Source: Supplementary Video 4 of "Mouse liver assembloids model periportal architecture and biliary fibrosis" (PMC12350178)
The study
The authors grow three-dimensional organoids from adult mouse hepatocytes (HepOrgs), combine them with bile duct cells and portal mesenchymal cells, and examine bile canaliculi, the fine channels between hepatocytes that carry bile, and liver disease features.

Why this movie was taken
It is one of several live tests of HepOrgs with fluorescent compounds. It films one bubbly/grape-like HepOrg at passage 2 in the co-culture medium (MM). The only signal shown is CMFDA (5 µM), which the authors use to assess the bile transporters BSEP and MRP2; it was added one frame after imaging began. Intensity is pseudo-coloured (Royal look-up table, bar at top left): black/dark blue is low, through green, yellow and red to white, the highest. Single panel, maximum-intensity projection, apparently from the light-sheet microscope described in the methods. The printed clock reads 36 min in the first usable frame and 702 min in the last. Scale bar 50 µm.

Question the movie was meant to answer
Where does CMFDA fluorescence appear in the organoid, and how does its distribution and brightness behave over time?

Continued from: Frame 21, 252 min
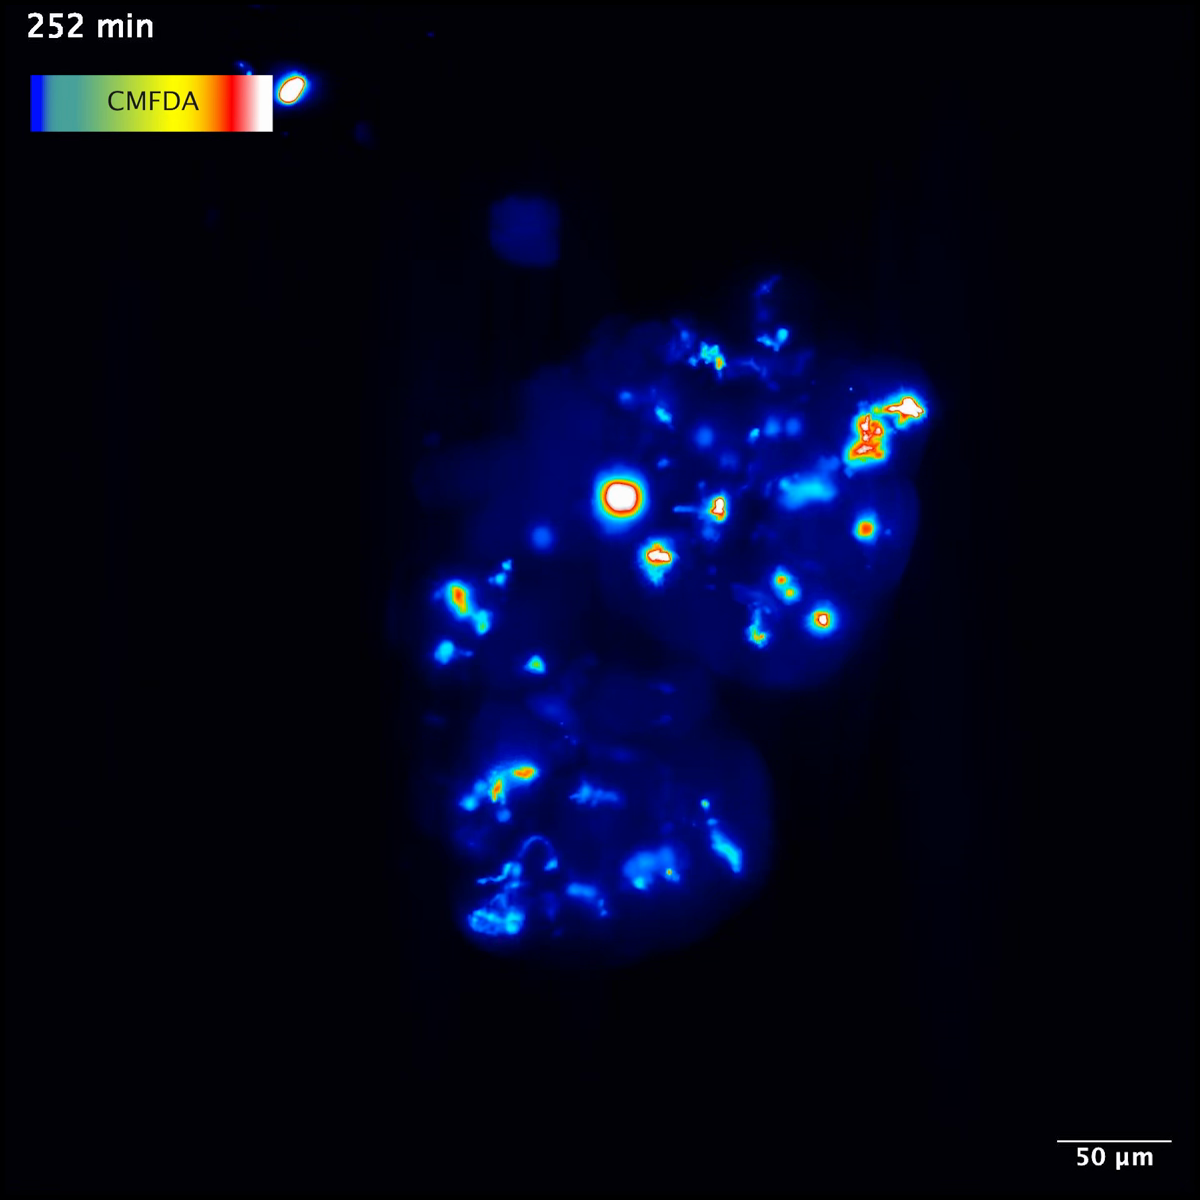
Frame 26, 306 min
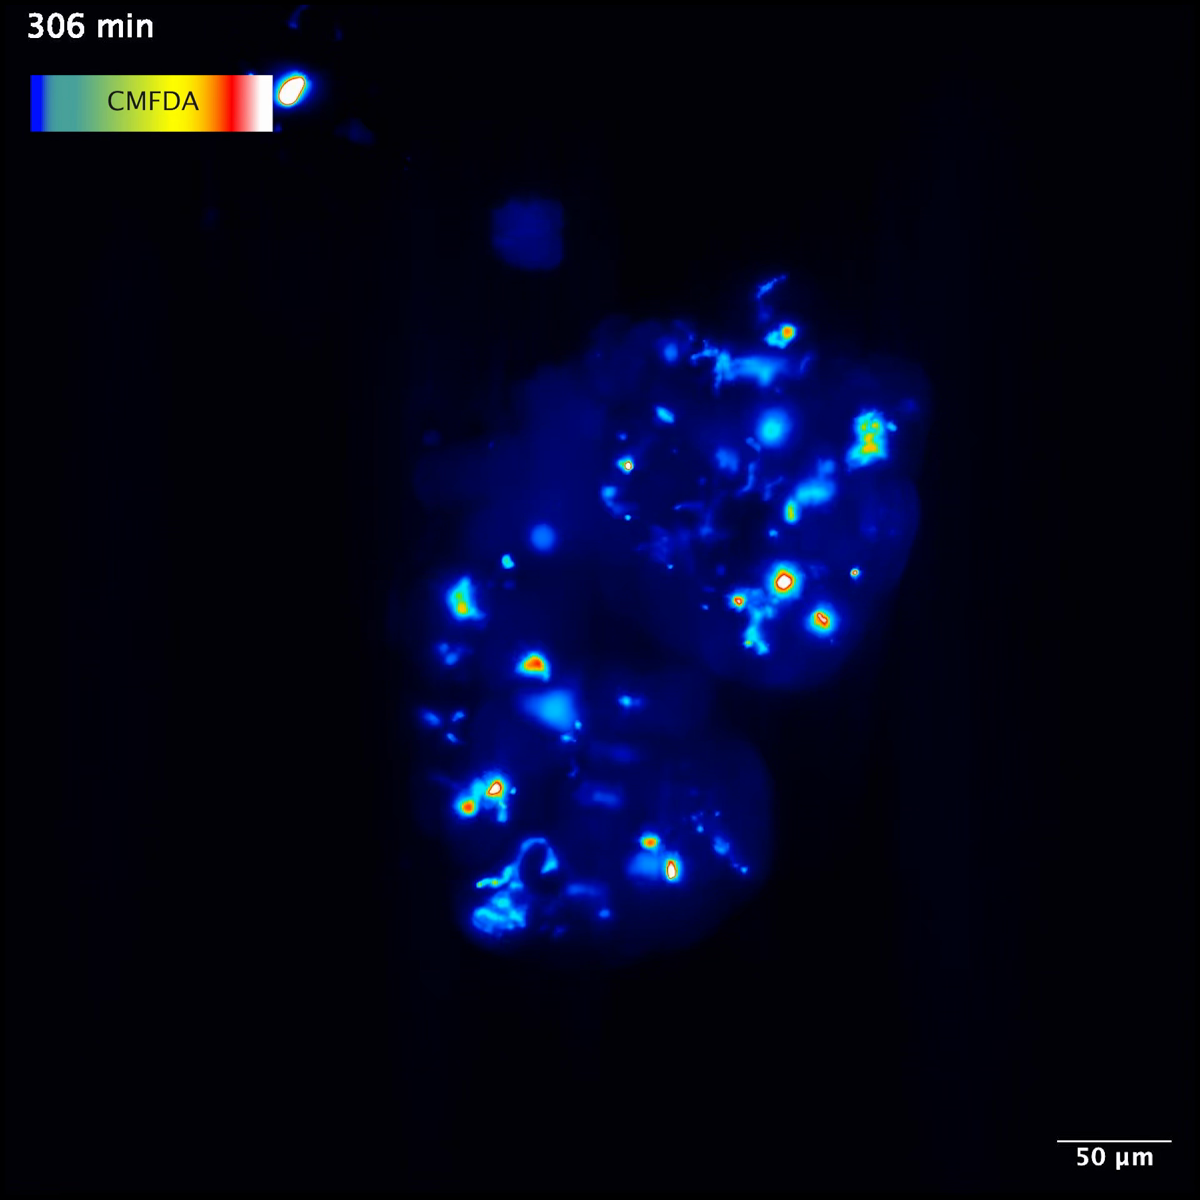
The upper lobe's long-filling lumen finally discharges. The round inner site, about 13 µm across where it is saturated, broadens slightly at 270 min, then drops to a dim, irregular patch within 18 min and to scattered remnants plus one tiny bright focus by 306 min. A sealed lumen that overfilled and then contracted or breached its junctions fits this best, though lysis of a dye-loaded cell remains possible. Short curved channels light up nearby at 288 min, perhaps receiving some dye, but no continuous path is visible.

The outer-edge cluster loses its tip by 288 min, while its body drains more slowly, so the two parts are not fully coupled. Elsewhere, two adjoining foci become one saturated round lumen, and the lower lobe's paired sites fade, then refill as compact foci. A wedge-shaped space fills between the lobes. Cell-body haze stays faint, so hepatocytes probably still export while individual lumens discharge.

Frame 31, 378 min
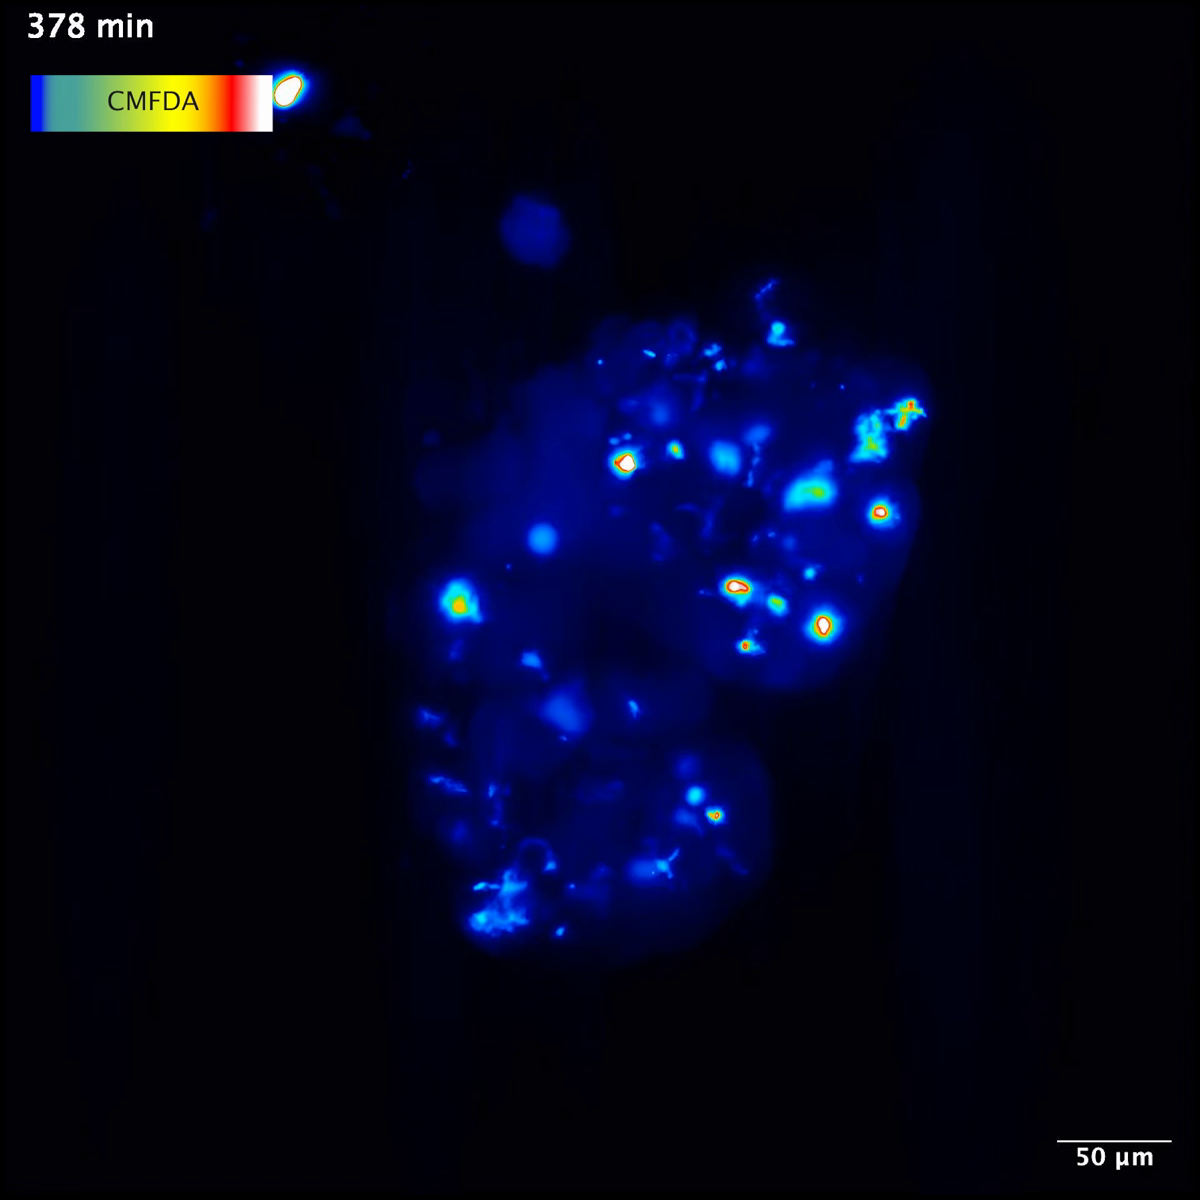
Lumens in both lobes keep discharging and refilling, each on its own schedule. The upper lobe's round saturated lumen and the branched space beside it are largely lost by 324 min, while a neighbouring lumen swells and saturates through 342 min, drops at 360 min and saturates again at 378 min. A full cycle in about 36 min fits contraction or transient leakage followed by renewed secretion better than dye-retaining cells. Cultured human hepatocytes contract their canaliculi every 20–30 min [PMC4867683], close to the 18 min sampling here, so still faster cycles would be missed. An arched space near the outer edge brightens sharply at 360 min and has faded to a broad patch by 378.

In the lower lobe, the paired foci empty by 324 min as a thin channel some 30 µm away brightens, then fades by 360. Dye might have passed between them, but the channel already held some dye at 306 min and no link is visible. In the outer-edge cluster, the body dims at 378 min as its tip brightens, which is consistent with intermittent connection.

Lower-lobe sites on the outer side fade by 360 min, so the lobe is again mostly drained, while compact sites in the upper lobe fill. Cell-body haze thins in the lower lobe, where clearance now seems to exceed new loading, but not on the upper lobe's inner side.

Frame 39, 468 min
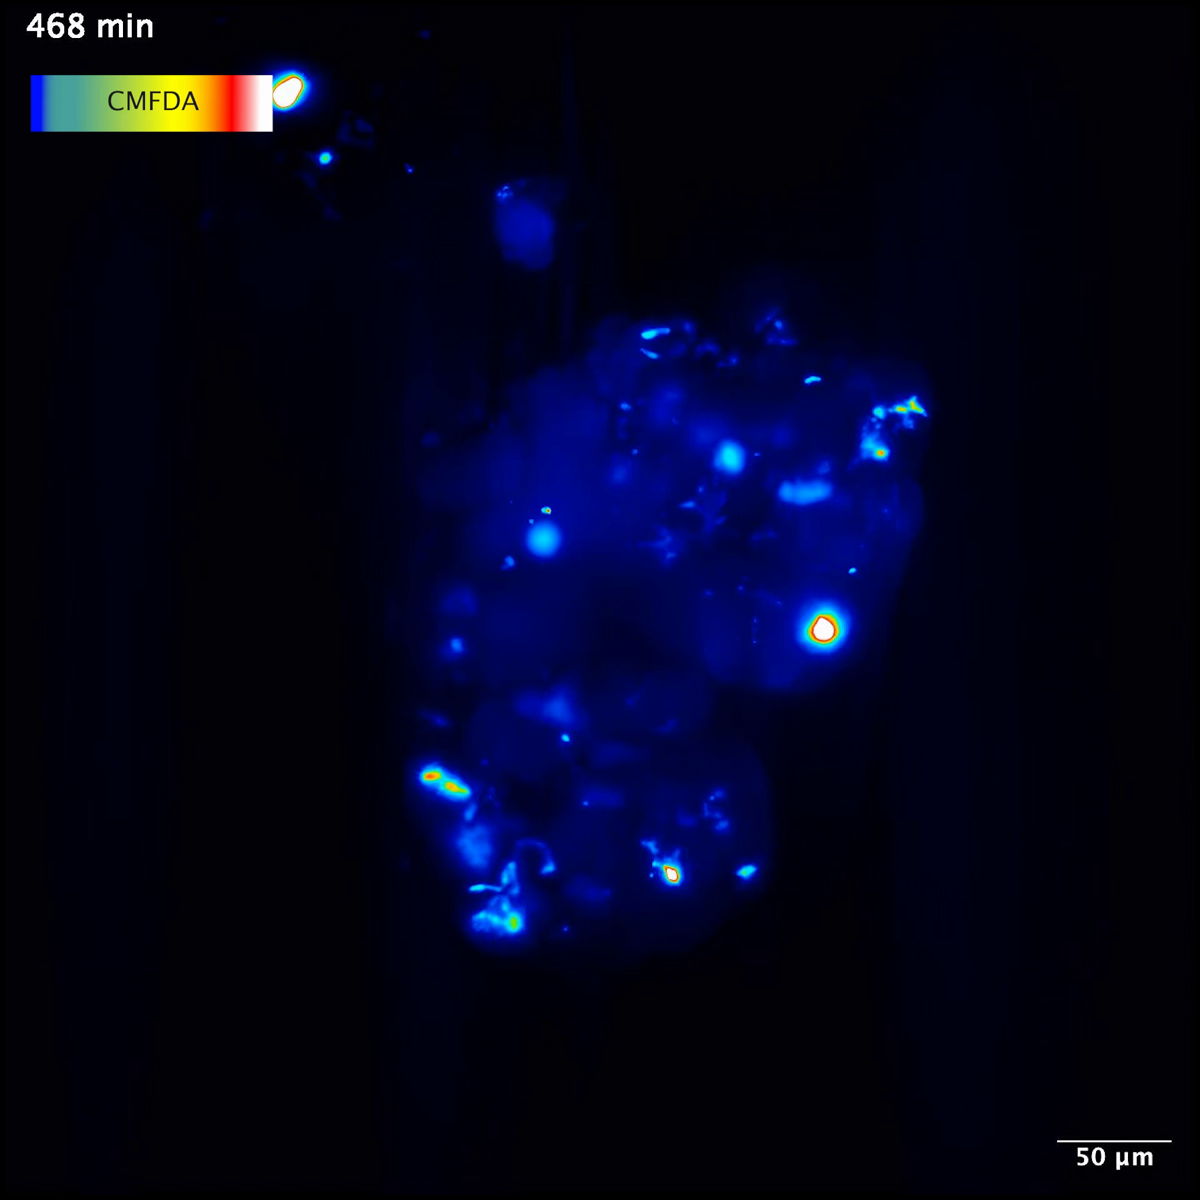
Upper-lobe lumens fill together briefly at 396 min, then most discharge while the lower lobe partly refills, so by 468 min the earlier contrast between lobes is largely gone apart from one large upper lumen. By 414 min two inner foci give way to a branched channel running to a third focus. Only the focus remains at 432 min, and it is gone by 468. This looks like lumenal dye spreading into a connecting canaliculus, with contraction and seal opening equally plausible drivers.

Other lumens empty at different speeds: the round one at the outer edge dims from 414 min and vanishes by 450, while a saturated inner site splits into two foci before fading. The compact sites on the opposite margin, lit since the start, drain between 450 and 468 min. The round lumen that cycled before 378 min now stays saturated and widens from about 5 to 9 µm across its saturated core. It has therefore switched from discharging to holding its contents while secretion continues.

In the lower lobe, outer-side canaliculi fill by 414 min and persist as an elongated pair. The inner foci fade from 414 min, well before a branched neighbour saturates at 468, so direct transfer between them is unlikely. Export evidently continues, although a shrinking dye supply could also explain the sparser upper lobe.

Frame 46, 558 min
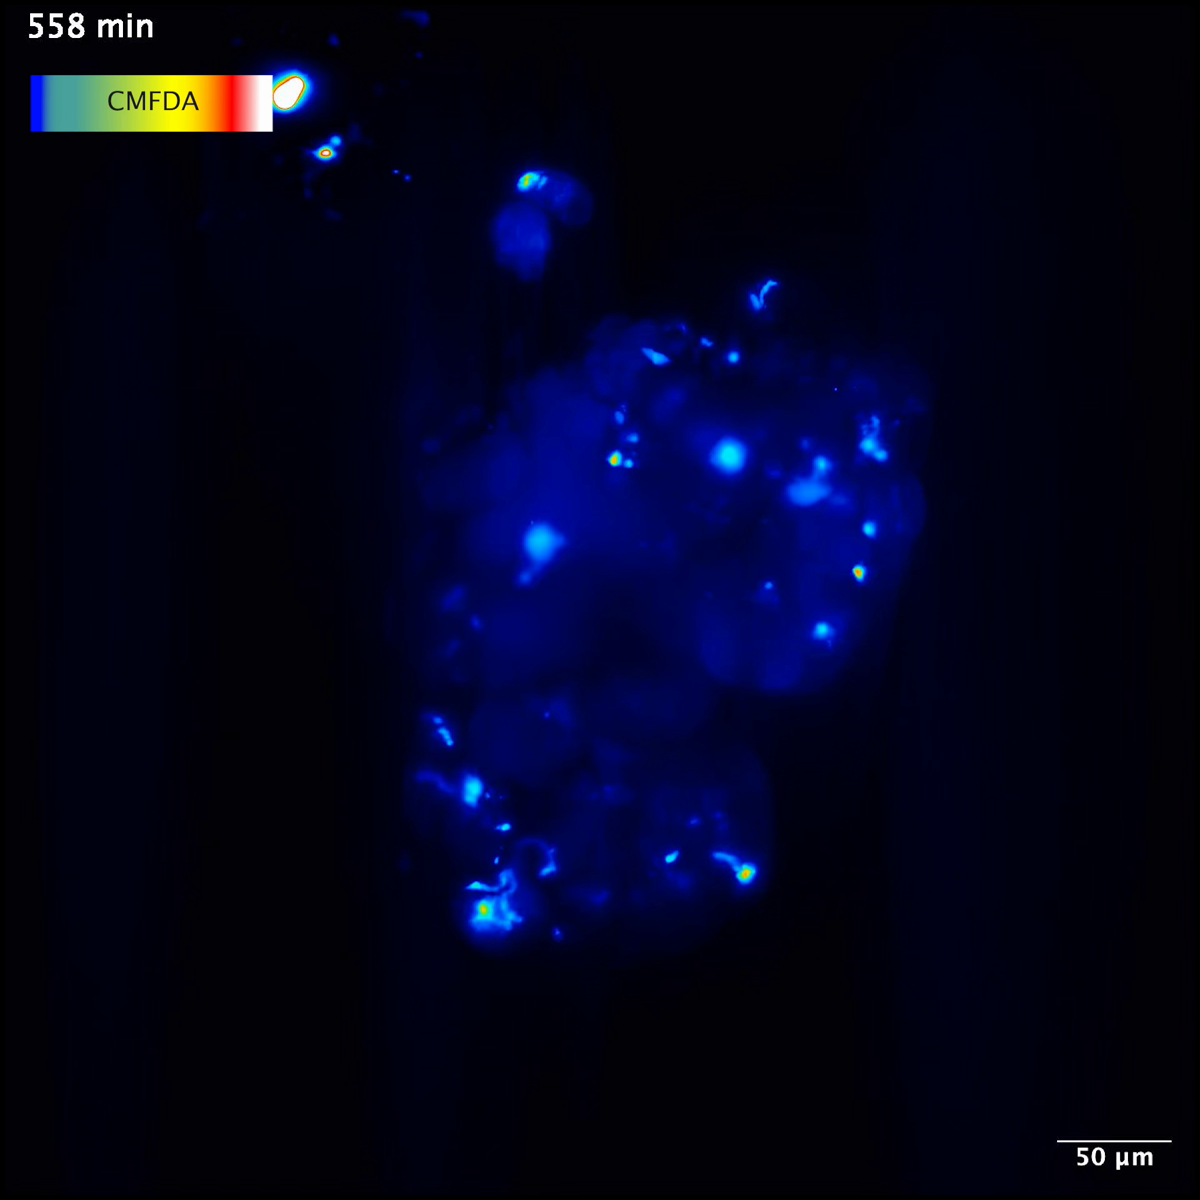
The upper lobe's large round lumen finally discharges. It widens slowly while saturated, to about 13 µm across, and turns angular by 522 min, then drops within 18 min to a dim patch and by 558 min to a small remnant. A branched canalicular cluster beside it lights up before this drop, becomes one compact saturated focus at 540 min that holds less dye overall, and is gone by 558. The cluster may have received an early leak, but it could equally have filled by its own secretion, and it does not gain dye when its neighbour collapses. Slow filling followed by abrupt loss fits pressure build-up ending in contraction or junctional opening; fluid injected into canaliculi elsewhere first dilates them, then makes the apical membrane bleb [PMC9930133].

In the lower lobe, the outer elongated pair extends inward by 486 min; its original end dims at 504 and the whole stretch drains by 522, suggesting movement along a connected channel. A separate round lumen fills by 540 min and empties by 558. A dim round lumen on the upper lobe's inner side, which had brightened slowly for hours, starts to lose its outline at 558.

No lumen within the organoid is saturated at the end, and lower-lobe cell bodies continue to fade, so less dye is probably left to export there. The upper lobe's central round lumen holds its brightness, which argues against bleaching as the cause.

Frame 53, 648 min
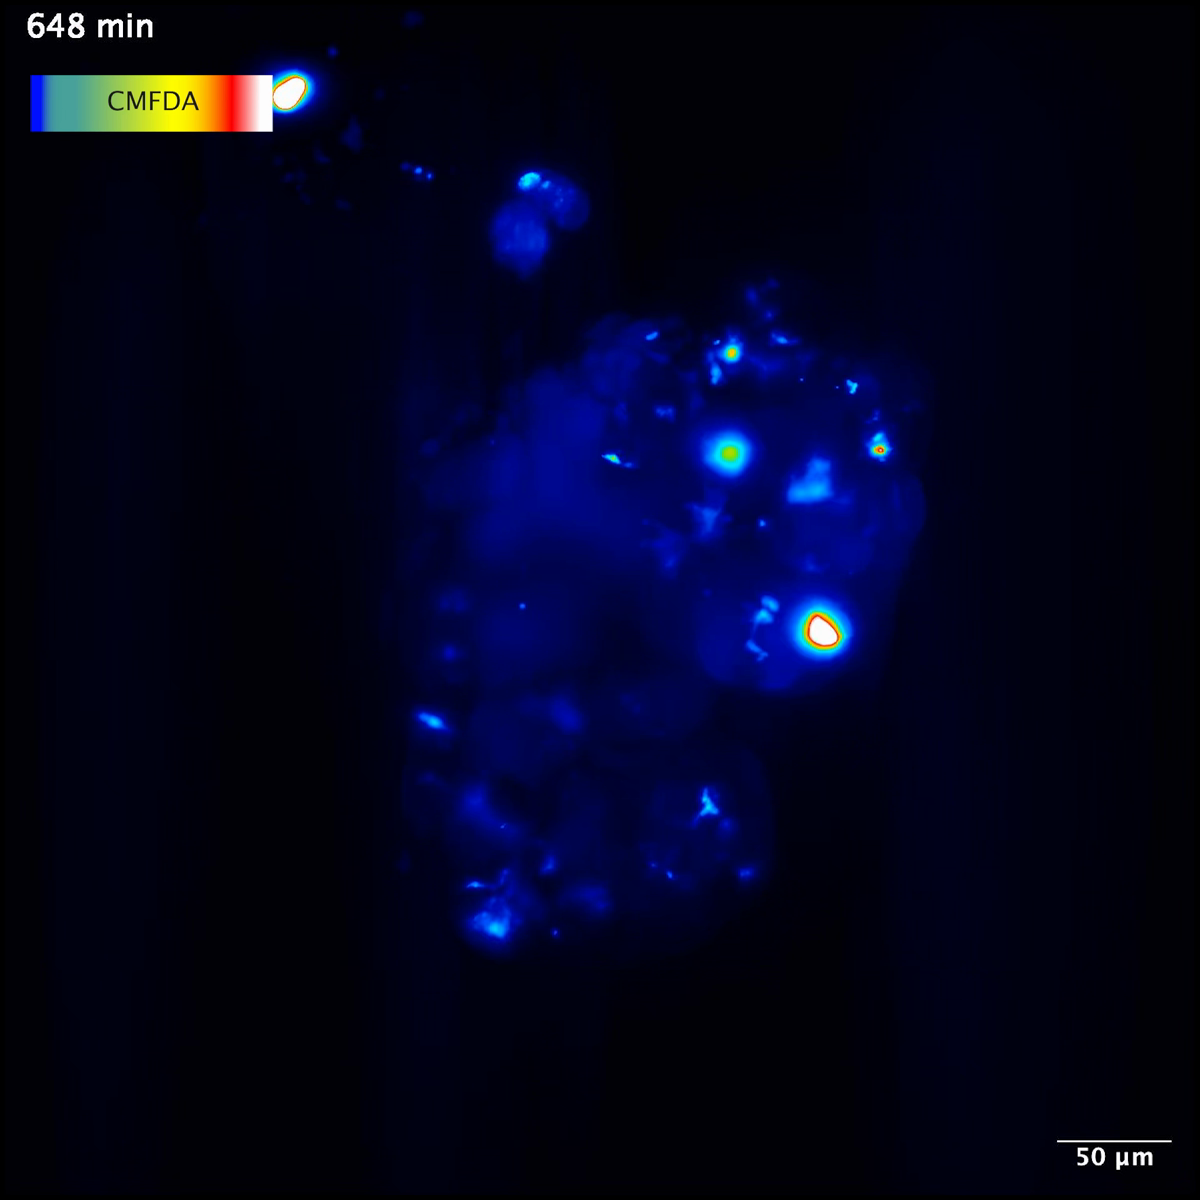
The upper-lobe lumen that had just discharged refills, so its loss was release and not failure of export. Its small dim remnant at 558 min climbs through 576 and is saturated again by 594, and its saturated core reaches about 12 µm across by 648, close to its earlier size. Some hepatocytes can therefore still deliver enough product to saturate a lumen, although transfer from other lumens could contribute. The branched space beside it refills in step and saturates by 630, so the two gain dye together at first. The branched space then collapses to thin remnants within 18 min, while its round neighbour stays saturated and becomes only slightly larger. Contraction or a local junctional opening fits this best, with no clear sign that its contents entered the neighbour.

Other lumens keep their own timing. Two outer-edge foci peak and empty one after the other, and the dim round lumen on the inner side is lost by 576 min. The central round one brightens slowly, probably still sealed. The lower lobe mostly drains, apart from a small branched site appearing by 648, and its cell bodies continue to clear.

